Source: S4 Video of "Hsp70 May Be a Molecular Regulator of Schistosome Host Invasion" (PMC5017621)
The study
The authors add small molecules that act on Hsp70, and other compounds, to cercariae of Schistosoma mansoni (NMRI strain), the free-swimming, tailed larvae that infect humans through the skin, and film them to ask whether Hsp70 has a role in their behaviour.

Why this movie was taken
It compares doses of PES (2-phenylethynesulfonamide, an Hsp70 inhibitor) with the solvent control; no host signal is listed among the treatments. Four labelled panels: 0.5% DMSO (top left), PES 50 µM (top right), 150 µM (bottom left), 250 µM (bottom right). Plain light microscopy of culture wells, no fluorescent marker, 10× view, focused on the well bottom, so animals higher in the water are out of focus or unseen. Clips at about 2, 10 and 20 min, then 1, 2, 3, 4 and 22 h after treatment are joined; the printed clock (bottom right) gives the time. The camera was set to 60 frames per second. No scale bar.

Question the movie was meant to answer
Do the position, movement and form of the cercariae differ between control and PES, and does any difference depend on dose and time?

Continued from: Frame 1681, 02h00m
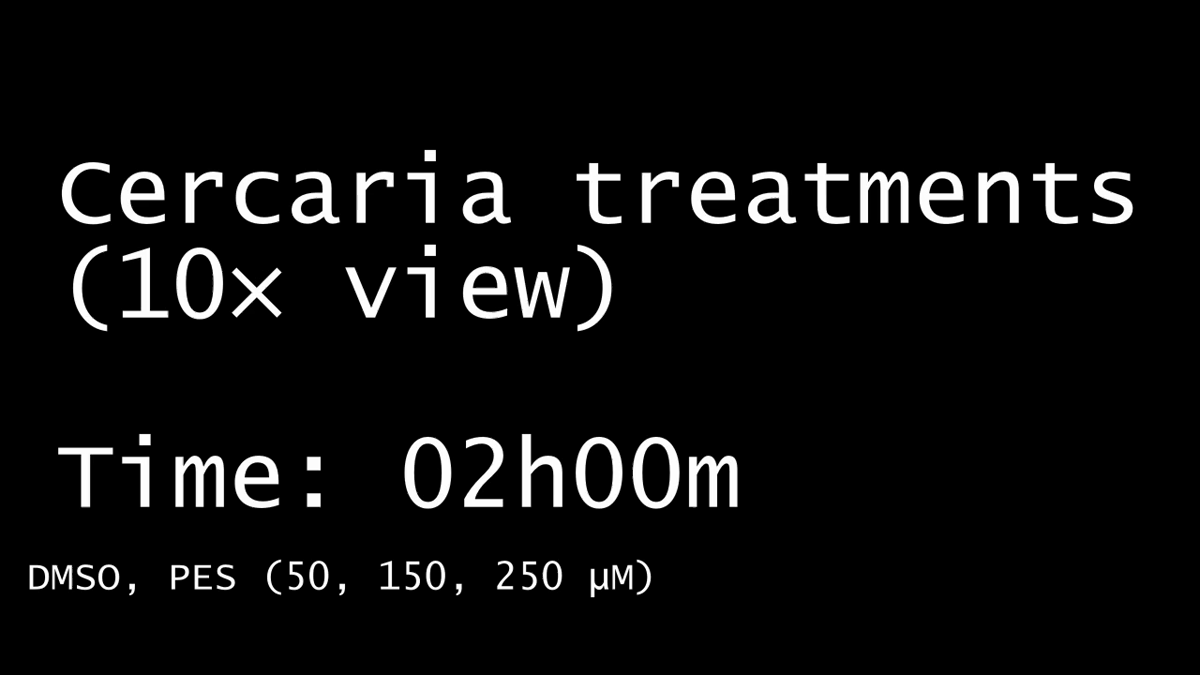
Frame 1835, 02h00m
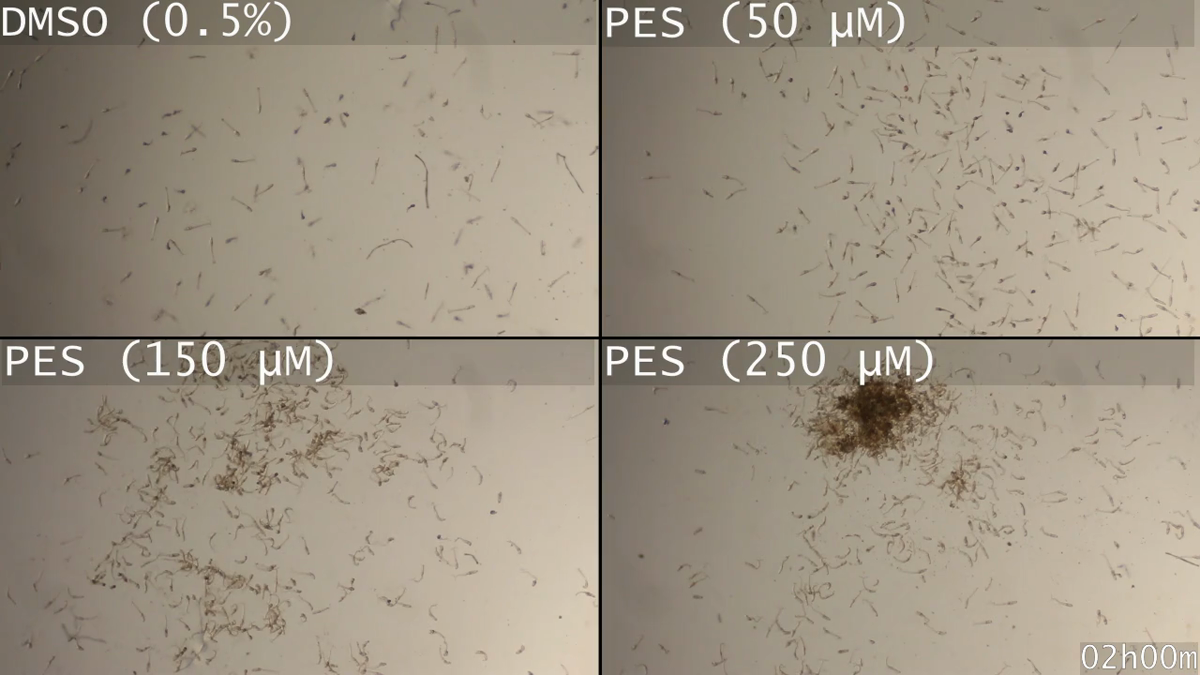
By 2 hours the larvae at 150 µM PES have begun to clump, gathering into several small knots and strands of curled bodies, much as 250 µM larvae did around their main mass at 1 hour. This delayed repeat fits drug or damage building up in each larva rather than a fixed ceiling for that dose. At 250 µM a dark, compact mass is still present, so its larvae have probably stayed bound, though the hour between was not filmed and the well could have been disturbed. Lasting tangling or adhesion is favoured.

A few free larvae at 250 µM are now short bodies with no visible tail, among many that keep one. These are the first hint of tail loss, though a tail curled under the body could look the same.

The 50 µM larvae have not followed: they remain settled in large numbers, yet mostly straight and separate, like the sparser DMSO larvae. Crowding alone therefore does not cause clumping, and bending probably needs a higher drug threshold than settling. Many 150 µM larvae still carry tails, so mass transformation remains unsupported. Whether they still writhe cannot be judged from this first view.

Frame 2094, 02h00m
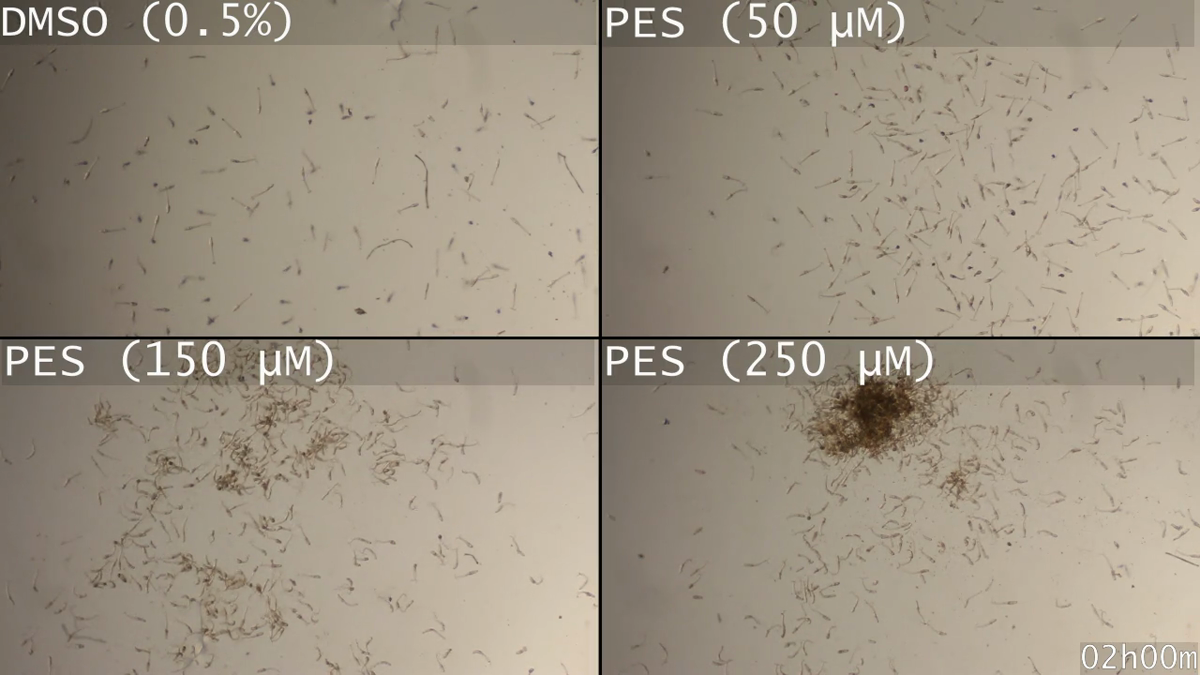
The larvae at 150 µM PES are still writhing at 2 hours, which settles the open question, but they no longer get anywhere. Over about four seconds, bent larvae there keep changing their curl near the same spots, while their knots and strands keep their positions and rough outlines. At 1 hour these larvae still rearranged freely, so they have now lost travel as well as begun to clump, as the 250 µM larvae did earlier. Loss of useful propulsion would keep neighbours together once they touch, though sticking to each other or to the well bottom could itself prevent travel.

At 250 µM the contractions themselves are now fading. About three in five free larvae keep their place and shape, against a quarter at 1 hour, and the rest mostly swing a tail or alter a bend where they lie. The main mass and its satellite knot hold firm, with movement inside hidden. Fatigue, toxicity or spent glycogen could each explain the decline, which follows loss of travel rather than preceding it.

The straight 50 µM larvae mix resting with changes of place about as DMSO larvae do, and their crowd persists. They keep locomotion that the higher doses have lost, yet still remain mostly near the bottom.

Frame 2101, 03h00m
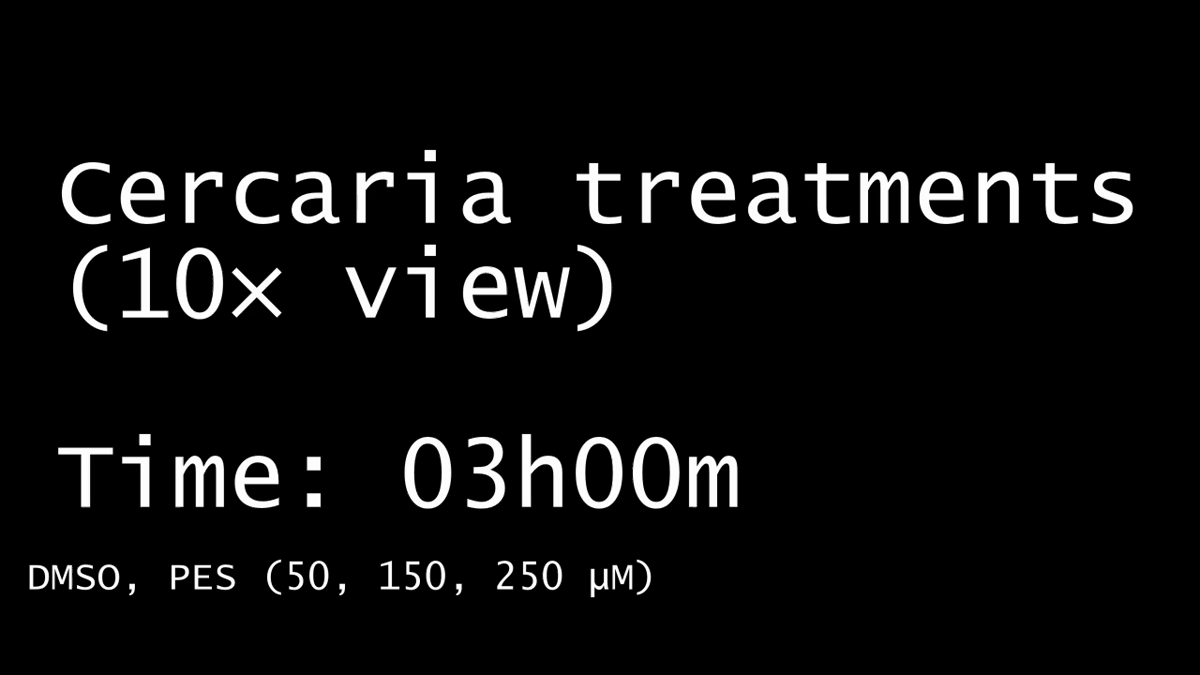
The larvae are again unseen: only the title card for the 3-hour clip is shown, so this hour gives no evidence of change in any well. When last filmed, 250 µM PES larvae lay around a lasting compact mass with most free animals already still, 150 µM larvae writhed in place in small knots and strands, and 50 µM larvae were settled but straight and mobile, like the sparser controls.

The 150 µM well is now the most informative. If its larvae keep following the 250 µM course, their writhing should fade and their knots might merge into a mass, although larvae that no longer travel may be unable to bring separate knots together. Persistent small knots would then reflect lost propulsion rather than a milder effect. Further fading at 250 µM would suggest spent glycogen or toxicity, and stillness among controls would point to ordinary ageing. Bending at 50 µM would show that this dose is slow rather than below threshold.

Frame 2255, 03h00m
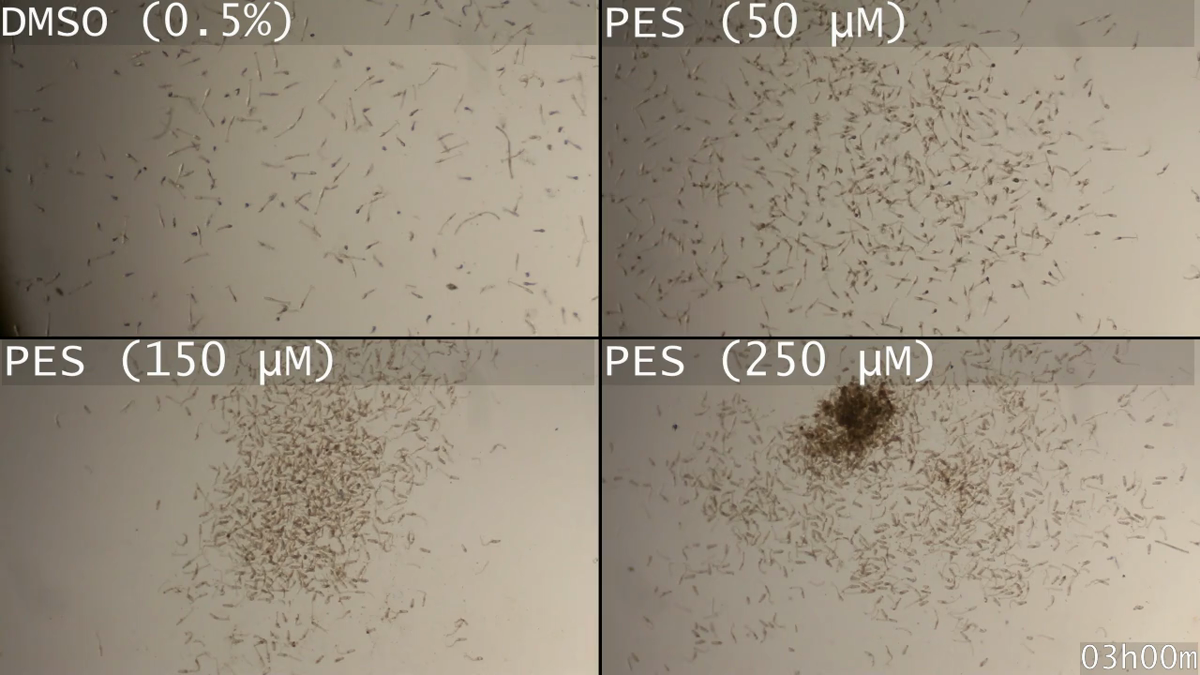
By 3 hours many larvae at 150 and 250 µM PES have probably lost their tails. Among larvae that keep one lie plump, oval bodies with no visible tail, and thin, pale threads with no body attached lie nearby. The shift is sudden at 150 µM, where nearly all isolated larvae were long and tailed an hour ago and about half are now short. With no host signal listed, PES may have set off part of the change towards the skin-stage larva, or damage may have broken the body–tail junction. Shear alone can detach tails (PMC3597483), so disturbance between clips could have finished weakened ones.

The 150 µM larvae form one broad, dense crowd of mostly separate bodies, with no compact mass. Their 2-hour knots were therefore loose, undone either by the larvae, by loss of the tails that tangled, or by swirling between clips. At 250 µM a dark mass persists, with a looser fringe and a second loose cluster nearby, so durable binding still seems confined to the highest dose.

At 50 µM the larvae remain tailed and many are straight, though some tails are curved. DMSO larvae, still mostly straight and tailed, are more numerous near the bottom than before, so time or a shifted view also brings some into sight. Whether the high-dose larvae still writhe cannot be judged from this first view.

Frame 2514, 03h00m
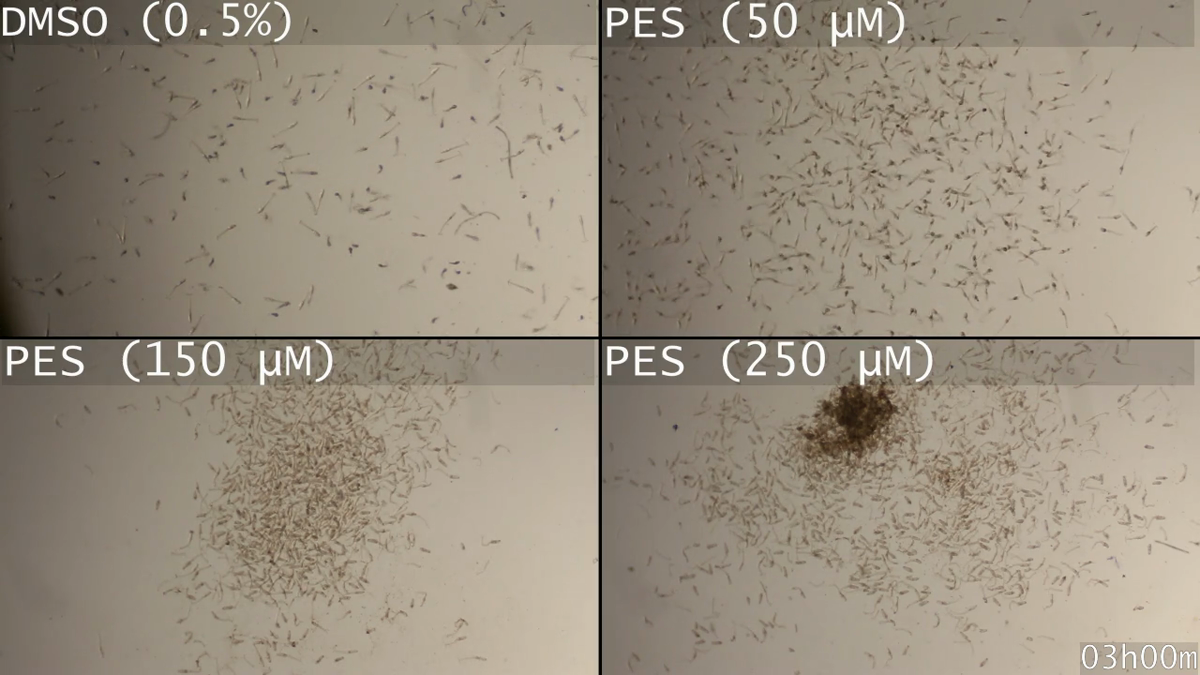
Most larvae at 150 and 250 µM PES have stopped moving visibly by 3 hours. Over about four seconds, roughly seven in ten isolated larvae at 150 µM and nearly nine in ten at 250 µM keep their place, angle and shape. A minority, mostly still tailed, alter a bend or swing a tail where they lie, so muscle has not failed in every animal. At 150 µM this is a steep fall from the writhing of an hour earlier, and it arrives together with the short, apparently tailless bodies. The short forms persist unchanged through the clip, so they are not swimmers seen end-on. Losing the tail removes the swimming motor, but bodies have their own muscle, so stillness also suggests fatigue, toxicity or slow activity after shedding.

Larvae this still probably did not disperse their own knots after losing movement, so swirling or handling between clips is a likely cause. The 250 µM mass holds apart from small shifts at its fringe, which fits firmer binding, with movement inside hidden.

The 50 µM larvae are now the most mobile in any well: nearly all tailed animals change place or heading within a persistent crowd, more than in DMSO. Their tail propulsion works, so settling at this dose more likely reflects altered control of swimming than failed muscle. DMSO larvae still mix resting and moving.

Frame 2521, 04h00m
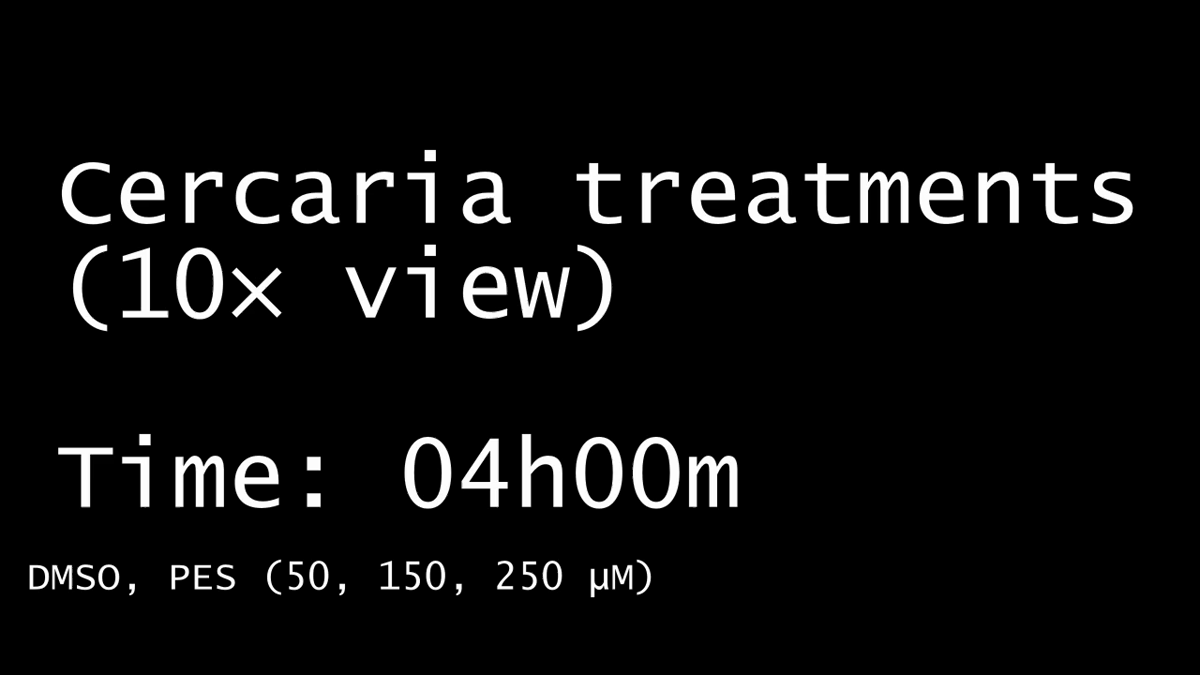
The larvae are out of view for this hour: only the title card for the 4-hour clip is shown, so nothing can be said about change in any well. When last filmed, most 150 and 250 µM PES larvae lay still, many as short bodies beside loose threads, the 250 µM larvae kept a bound mass, and 50 µM larvae were settled but tailed and very mobile.

The 4-hour clip is the last before a long gap to 22 hours, so it is the best remaining chance to see whether the stillness is a pause or a lasting decline. Tailless bodies that resume stretching and contracting would fit the start of a transformation; bodies that stay motionless would suggest exhaustion or toxicity. More separated tails beside bodies would make shedding more convincing. Bending or tail loss at 50 µM would show that this dose is slow rather than spared.

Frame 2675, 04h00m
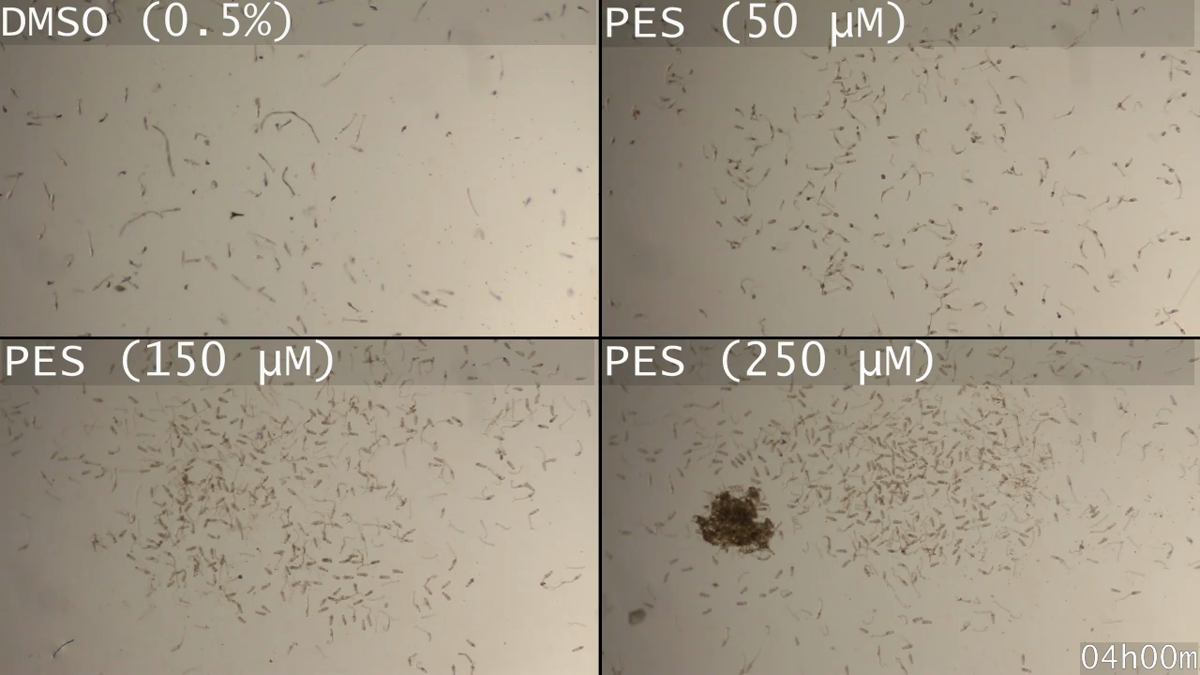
By 4 hours tail loss is plain among larvae at 250 µM PES. Most free animals are now short, oval bodies with no visible tail, and pale, thin threads with no body attached lie among them. At 150 µM the same short bodies lie beside others that still carry curved tails, so tail loss looks partial there. PES may have triggered part of the transformation towards the skin-stage larva, or damage may have weakened the body–tail junction until it broke. Separation alone does not show a healthy transformation.

The bound mass persists at 250 µM but now lies elsewhere in the view, as the free crowd does too. The well was probably moved or swirled, and the mass survived that, which fits real binding. Most larvae lie free outside it, so binding is not the general fate even at that dose. At 50 µM tails remain common, but many are now curved and bodies look compact, suggesting this dose is slow rather than below threshold for bending. DMSO larvae stay sparse and mostly straight. Movement cannot be judged yet.

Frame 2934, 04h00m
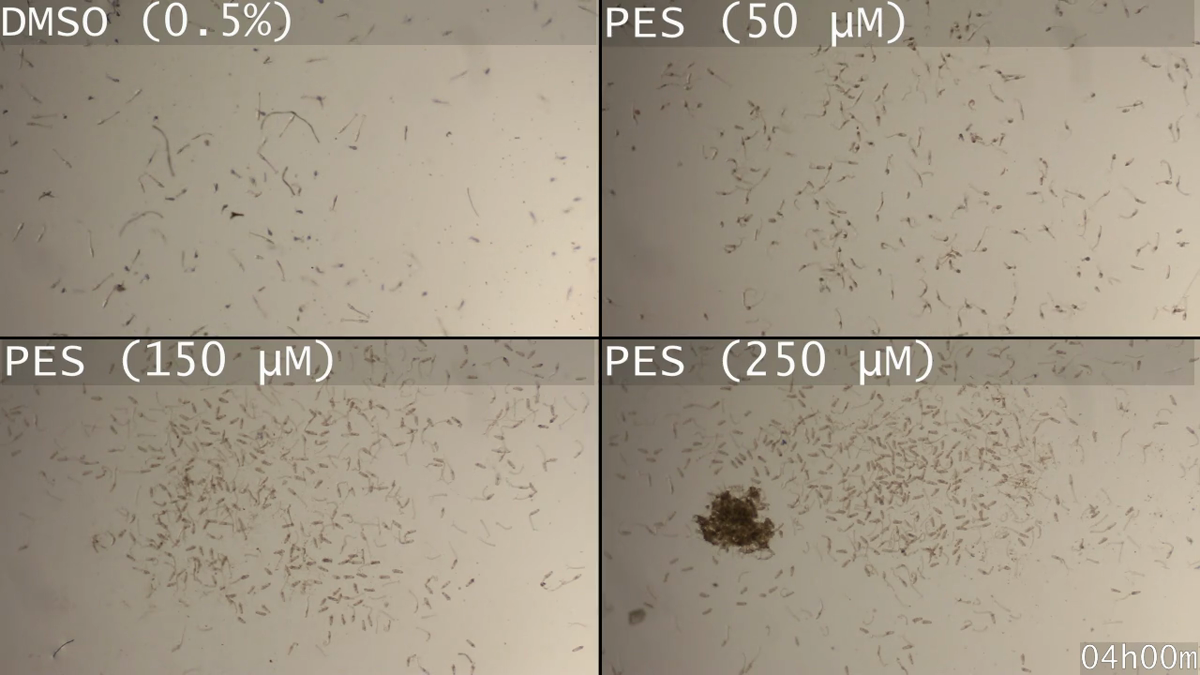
At 4 hours the larvae at 250 µM PES are almost motionless, and those at 150 µM nearly so. Over about four seconds, practically every short body at 250 µM keeps its place and angle, and the mass holds its outline; at 150 µM about nine in ten do, while a few, mostly tailed, slightly change their bend. The stillness seen at 3 hours was therefore not a brief pause but has lasted or deepened in both wells. Bodies can move by their own muscle after losing the tail, so this suggests fatigue, toxicity or slow post-shedding activity. So brief a view cannot show death.

At 50 µM, tailed larvae still change place, heading and curvature throughout the crowd, and no more of them rest than in DMSO. Some of the curving I took as emerging bending is therefore active swimming, though controls that move look straighter, so a mild posture effect is possible. This dose still spares propulsion. DMSO larvae continue to mix rest with swimming, so ageing alone does not explain the decline.

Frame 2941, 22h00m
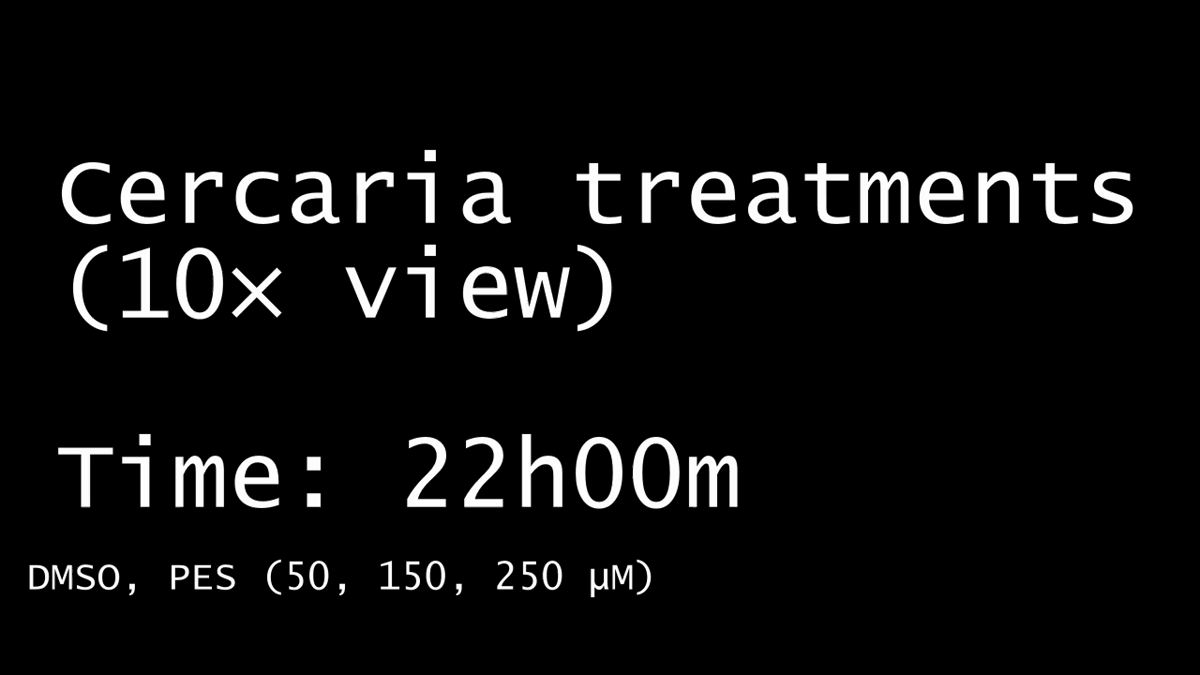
The larvae pass these 18 hours unseen: only the title card for the 22-hour clip is shown, so no well can yet be said to have changed. When last filmed, 150 µM PES larvae lay as short bodies with some slender, curved threads apparently free of any body, which strengthens the case for detached tails there as well as at 250 µM. At 50 µM the larvae were still tailed and mobile.

The control now matters most. In other work cercariae live about a day or two on stored glycogen and lose infectivity sooner, so some DMSO larvae may sink, slow or shed tails through age alone. Only differences beyond that can be credited to PES. Tailless bodies that still stretch and contract at the high doses would fit partial transformation; still, darkened or disintegrating ones would favour toxicity. Tail loss at 50 µM would mean that dose was slow rather than below threshold.

